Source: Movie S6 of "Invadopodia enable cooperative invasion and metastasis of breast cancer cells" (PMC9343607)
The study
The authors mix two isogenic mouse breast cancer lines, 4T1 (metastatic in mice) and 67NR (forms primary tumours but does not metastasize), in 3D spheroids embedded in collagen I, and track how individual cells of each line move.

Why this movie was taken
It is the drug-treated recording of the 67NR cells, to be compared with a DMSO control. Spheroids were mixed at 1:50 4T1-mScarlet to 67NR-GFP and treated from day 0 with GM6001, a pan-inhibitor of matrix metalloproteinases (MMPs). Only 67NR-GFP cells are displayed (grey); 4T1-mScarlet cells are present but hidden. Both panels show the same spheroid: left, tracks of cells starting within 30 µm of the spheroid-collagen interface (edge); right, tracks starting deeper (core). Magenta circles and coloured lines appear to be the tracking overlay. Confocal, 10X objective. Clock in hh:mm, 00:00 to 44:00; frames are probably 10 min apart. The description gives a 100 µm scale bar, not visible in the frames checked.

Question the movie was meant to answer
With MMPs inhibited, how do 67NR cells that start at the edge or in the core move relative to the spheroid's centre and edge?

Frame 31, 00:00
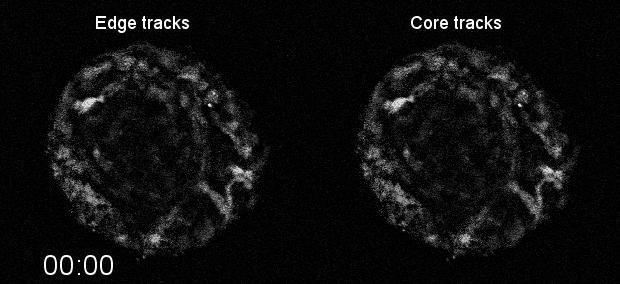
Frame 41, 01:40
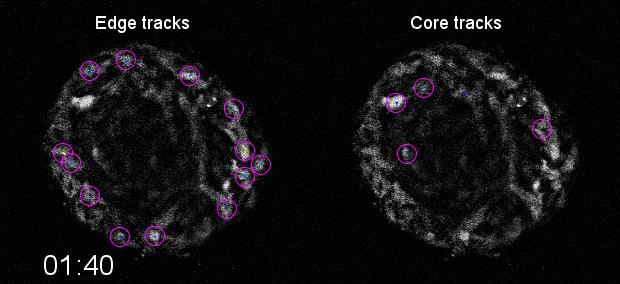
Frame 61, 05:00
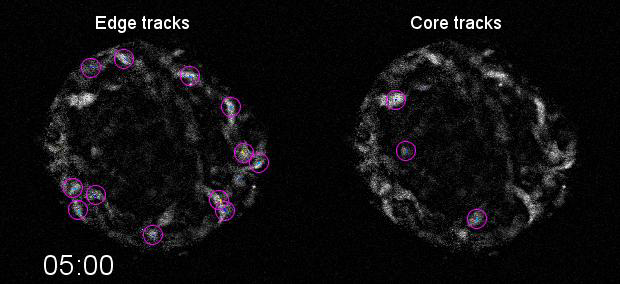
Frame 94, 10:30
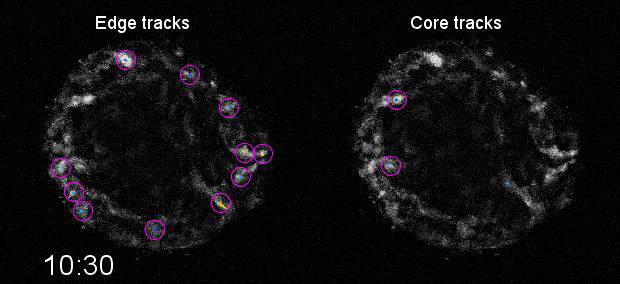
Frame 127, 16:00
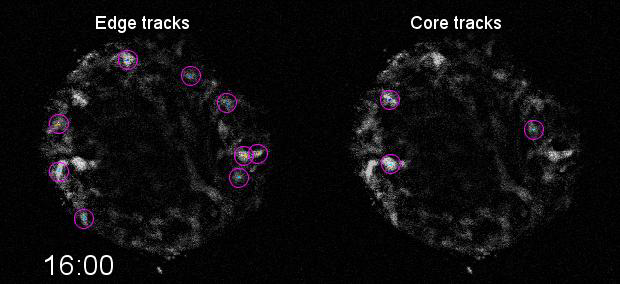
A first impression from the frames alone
The strand may be a seam dividing the ball into an off-centre core and a crescent. Seen: the dark central region is round but off-centre. One side of it ends fairly sharply along the internal strand, and the other sides end at the rim cells. The strand keeps roughly the same place and curvature for 44 h while neighbouring cells change shape, and a second faint parallel line appears beside it late. Cells in the crescent beyond the strand are brighter than the core, and the main bulge forms on that crescent side. Inference: light loss with depth should give a gradual, roughly concentric dimming, so it does not fully explain an off-centre dark zone with a sharp side. The strand could be a fusion seam between two aggregates, a sheet of matrix laid down inside the ball, or a front between cell groups. It would then split the 67NR population into two mechanical compartments, which an edge-versus-core split by distance does not capture.

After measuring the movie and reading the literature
Internal strand is probably cells, not a seam
In one drug-treated tumour cell ball, a thin line of labelled cells persists inside for 44 hours, but the tissue is about equally dim on both sides of it, so nothing seen here shows that it divides the ball in two.

The first reader asked whether an internal strand is a seam splitting this MMP-inhibited spheroid into an off-centre core and a crescent. The strand is real; the division is not supported. What cannot be tested comes first: there is no nuclear, membrane or matrix label, no cleared tissue and no film of assembly, and there is only one GM6001 spheroid in one slice.

The strand is a ridge of 67NR-GFP signal in 8 of 8 time-averages, about 8 px wide and 3.4 times its base. It is not fixed: it drifts inward in the first 12 h, its traced lower end shifts, and its brightest part moves from the lower to the upper half.

A dark compartment meeting a brighter one predicts a step. Beside the strand, the crescent exceeds the core side in 9 of 11 windows, but by only 1.5 counts on average. The crescent side is nearer the rim, and other sectors of the same ball show what depth alone gives: +0.3 to +8.3 counts. The step never exceeds that range (0 of 11) and is inside it in 7; in 4 it is lower, so depth is an imperfect model. Attenuation is known in spheroids over 100 µm, and dim centres appear in other slices. It probably explains most of the darkness; this is inference.

Movie S5 appears to show the 4T1 cells of the same ball. Its signal is anti-correlated with S6 near zero shift, and 4T1 bands run parallel to the strand. Bleed-through is therefore unlikely. Fig. 5a shows elongated 67NR cells interleaved with 4T1 cells in another GM6001 spheroid, so a cell file fits the reported tissue.

Motion does not settle the matter. Early shifts agree across the strand, but at 2 h steps the two sides agree within 1 px in only 10 of 21 intervals, and the median difference is largest there. Yet core and deep core, with no strand between them, agree in only 11 of 21. The crescent also carries more 4T1 signal in 11 of 11 windows, which may follow from its position nearer the rim. These two results count mildly for the compartment idea.

Persistence is ordinary here: fine texture elsewhere is as slow as at the strand, and faster in the DMSO spheroid. The paper plots the reduced motility (Fig. S5).

I commit to a file or edge-on sheet of elongated 67NR cells (~65%). A guiding matrix sheet (~17%), fusion seam (~8%) or cell-group boundary (~7%) remain possible. The chord direction is unexplained. Nothing here extends beyond this one spheroid.

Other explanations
1. Matrix sheet with cells aligned along it (~17%; may coexist with the best explanation). For: the paper cites ECM inside 4T1 spheroids; drops contain 20 µg/mL Nutragen; MMPs are inhibited; chord shape. Against: the visible line is GFP signal and its lower end shifts. Untested: no matrix label.
2. Fusion seam between aggregates (~8%). For: chord shape; parallel 4T1 and 67NR lanes. Against: round outline at the start with no obvious notch at the ends (by eye only), no extra step (0 of 11), one hanging drop of 3000 cells. Small clusters merging in the drop are not excluded.
3. Front between cell groups or mechanical compartments (~7%). For: more 4T1 signal on the crescent side in 11 of 11 windows and a small relative vertical motion (~2 SEM). Against: more 4T1 near the rim may itself reflect depth; a difference of similar size occurs inside the core where there is no strand.
4. Optical artefact or bleed-through making the strand (~3%). Against: anti-correlated channels, slow evolution.
Dark core on its own: mainly light attenuation ~80%; cell loss or necrosis not excluded.

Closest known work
Nearest: PMC9343607 (source, opened). Same: unsorted 67NR and 4T1 cells, elongated 67NR cells in figures, low motility under GM6001. Different: the strand and the parallel 4T1 bands are not described. What is left as new is only that one such line lasts 44 h in one spheroid.
PMC4909318 (opened): attenuation prevents complete confocal images of spheroids over 100 µm. Same proposed cause of the dim interior; no strand or off-centre core.
PMC6329783 (opened): tensional skin over compressed interior in fibroblast spheroids, with circumferential bead deformation at the edge and radial deformation deeper. General setting only.
PMC8564056 (listing only): breast cancer spheroid interiors differ in material phase. PMC8358442 (listing only): coalescing ovarian spheroids. Neither tested here.

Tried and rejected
Seam as a brightness step: 0 of 11 windows exceed the depth range; direct bootstrap alone was too wide to exclude a step. Bleed-through: rejected. Strand as uniquely stable in fine texture: not supported (0.21 vs 0.22), though drift lowers the strand's score. Seam as a motion boundary: inconclusive; my first reading, clear co-movement, was too strong. S3 ridge null: discarded, mask failed. Outline solidity 0.88-0.91: not used, ragged mask. S5/S6 outline IoU 0.883: weak, similar-sized balls could match.

